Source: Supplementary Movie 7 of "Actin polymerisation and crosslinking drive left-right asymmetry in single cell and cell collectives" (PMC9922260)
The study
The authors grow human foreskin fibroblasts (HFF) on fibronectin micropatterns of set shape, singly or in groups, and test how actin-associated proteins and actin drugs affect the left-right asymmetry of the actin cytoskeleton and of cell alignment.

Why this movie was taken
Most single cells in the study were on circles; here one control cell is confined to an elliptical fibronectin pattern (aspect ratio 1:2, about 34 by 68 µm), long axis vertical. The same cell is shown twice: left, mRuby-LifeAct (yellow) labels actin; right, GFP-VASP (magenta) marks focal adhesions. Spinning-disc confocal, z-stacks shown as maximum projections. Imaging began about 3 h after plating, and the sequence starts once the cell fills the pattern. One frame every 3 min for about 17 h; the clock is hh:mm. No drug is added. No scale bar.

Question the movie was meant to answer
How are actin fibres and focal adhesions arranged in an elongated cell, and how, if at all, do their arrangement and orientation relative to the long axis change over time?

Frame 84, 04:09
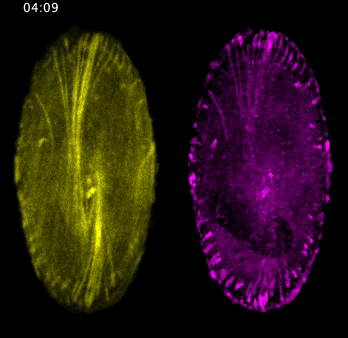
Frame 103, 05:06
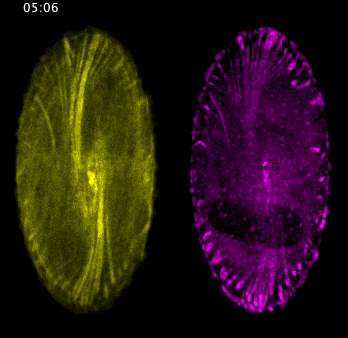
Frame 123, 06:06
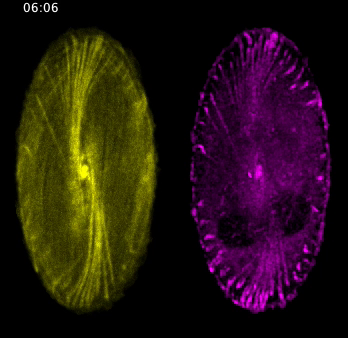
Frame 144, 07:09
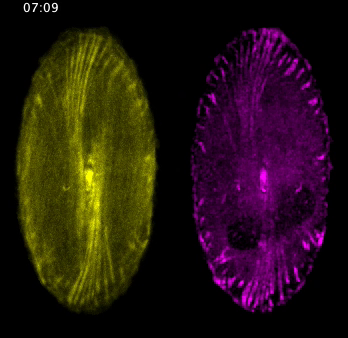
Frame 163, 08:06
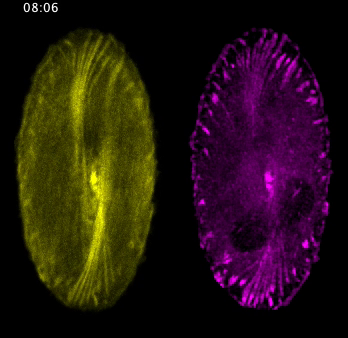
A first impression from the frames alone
A VASP spot orbits the midline body far faster than the nucleus turns, then appears to merge with it. The spot lies above the body at 04:09–05:06, on its left at 05:48–06:18 and beneath it by 06:48: roughly half an anticlockwise turn in under two hours, while the nucleus turns only a few tens of degrees at most. By 07:18–08:06 it is a bead under the body and then is no longer separable. Inference: the flow may be a vortex with angular speed falling with distance from a core at the midline body, rather than rigid rotation, and the body may grow by capturing nearby VASP clusters. A pull by one local fibre could give the same path.

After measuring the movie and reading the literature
Protein speck circles and joins central actin body
In one oval-shaped fibroblast, one bright speck of the adhesion protein VASP swung about half a turn anticlockwise around a dense actin clump in roughly two hours, about three times faster than the nucleus turned, then moved against the clump until the two could no longer be told apart, most likely carried by the cell's known swirling actin flow.

What cannot be tested comes first: there is one spot, one merger and one cell, no depth data, and no other movie opened carries VASP.

The speck is real. It is bright from the first frame, before a compact midline body is recognisable, and nearly absent in LifeAct. Between 04:54 and 06:48 it passes from above the body, down its left side, to below it: 163 degrees anticlockwise in 1.9 h at 2-4 um, and equally about a fixed point. The nucleus meanwhile turns about 51 degrees, a ratio of about three. The bead then sits under the body and the gap closes between 07:48 and 08:36. That is a merger in projection.

What moves it? On 4 of 4 legs of the path the local image flow, measured at the same time, points the way the speck goes, in VASP with the speck masked and in LifeAct where it is almost dark. On 3 of 4 legs the speck is two to four times faster than the median flow, so some local pull remains possible. The flow is the anticlockwise swirl the paper reports for this movie. Carriage is inferred, not shown.

The first reader's vortex is supported only in part. In f84-141 angular speed falls with distance in both channels (VASP about 50 to 9, LifeAct about 59-79 to 29 degrees per hour), so rotation is not rigid then. But the flow is present before a recognisable body, its centre is a midline band, and at f220-280 the LifeAct profile is flat. Tracking the other puncta, as the reader proposed, gives 13 tracks, 8 anticlockwise and 5 clockwise, with no radial trend. In circular cells the swirl falls towards the edge in 3 segments from 2 cells, but is level or peaks near 10 um and not at the centre; other segments were noisy, flat or failed.

Growth by capture is at most minor: the body's bright VASP signal more than doubles before the speck arrives and nearly doubles afterwards, with one merger seen. Saturation makes this approximate. The speck could be a GFP aggregate or autofluorescent granule.

The paper plots only fibre tilt. The nearest paper opened, in Caco-2 cells, already shows blobs carried by a chiral flow and angular speed against distance. What is left is a single tracer of a known flow that ends in an actin/VASP body: neat, but one event.

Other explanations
Movement: 1. Pull or guidance by a local fibre or motor, about 20%. For: spot faster than median local flow on 3 of 4 legs. Against: same direction as local flow on 4 of 4 legs. The fibres also carry the flow, so the two overlap.
2. True vortex with its core at the body, about 5%. For: angular speed falls outward in f84-141 in both channels. Against: flow precedes a recognisable body, centre scan is a band, late LifeAct profile flat; puncta tracks show no radial trend; circular cells are level or peak near 10 um.
3. Body motion or frame drift: excluded by the fixed-point angle.
Separate questions, not exclusive with the above: 4. Spot is an aggregate or autofluorescent granule and not a functional VASP cluster, about 40%. For: compact, hours-long, nearly LifeAct-negative. Against: none decisive.
5. Overlap in projection without fusion, about 35%. For: maximum projection, saturated core. Against: the gap closes gradually over f157-173 and no bead reappears in f175-185.

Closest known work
PMC12387757 (opened; Caco-2, eLife 2025) is nearest for the mechanism: nucleus turns about 50 deg/h, cytoplasm and actin blobs circulate the same way, and angular velocity is plotted against distance. Differs: clockwise, epithelial, peak at 10-20 um in an actomyosin ring, no VASP, no merger in the passages read.
PMC9922260 (opened, source): same cell, same anticlockwise swirl and nuclear rotation; no spot tracking or radial profile.
PMC6432717 (opened; HFF on circles, 2019): centripetal flow becomes swirling and the nucleus follows; no spot in the passages read.
PMC10942803 and PMC3972149 (not opened; search listings only): organelle positioning and chirality; VASP clumps with actin aggregates under a drug.
LEFT AS NEW: one VASP-channel spot followed for half a turn past and into an actin/VASP body, about 3 times faster than the nucleus, in one elongated fibroblast.

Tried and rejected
Orbit as body motion: rejected.
Reader's own test, all VASP puncta: 13 other tracks, 8 anticlockwise and 5 clockwise; median 6.2 (n=8, <5 um), 21.1 (n=1), 4.4 (n=3) and -8.2 deg/h (n=1, >11 um). Too few and mixed, so puncta do not confirm differential rotation.
Lag-3 frame-wise LifeAct correlation at f84-141: 4-9 deg/h inside 7 um and near zero beyond; judged limited by anchored texture and the 4-px search, but it counts against absolute speeds. VASP and LifeAct speeds differ about twofold.
LifeAct f220-280: flat profile.
Body as vortex core: not supported. Spot as main source of body growth: rejected.
Other movies, deg/h from inside outwards: Movie 4 before LatA 35+-45, 43+-35, 89, 60, 23; LatA -50, -53, -47, -35, -14. Movie 5 LatA 39+-32, 38+-26, 9, -15, -7; washout 86, 71, 78, 50, 14. Movie 6 untreated 0, 9, 8, 2, 1; LatA 3, -1, -1, -1. Movie 1 -1.4, 0.8, 1.9, 0.2 (failed on a visible swirl). Movie 8 before -22+-12, -2, -3, 0, 0; LatA 0, -17, -9, -2, -2. Sign reverses under LatA clearly in Movie 4 and in the outer rings of Movie 5.

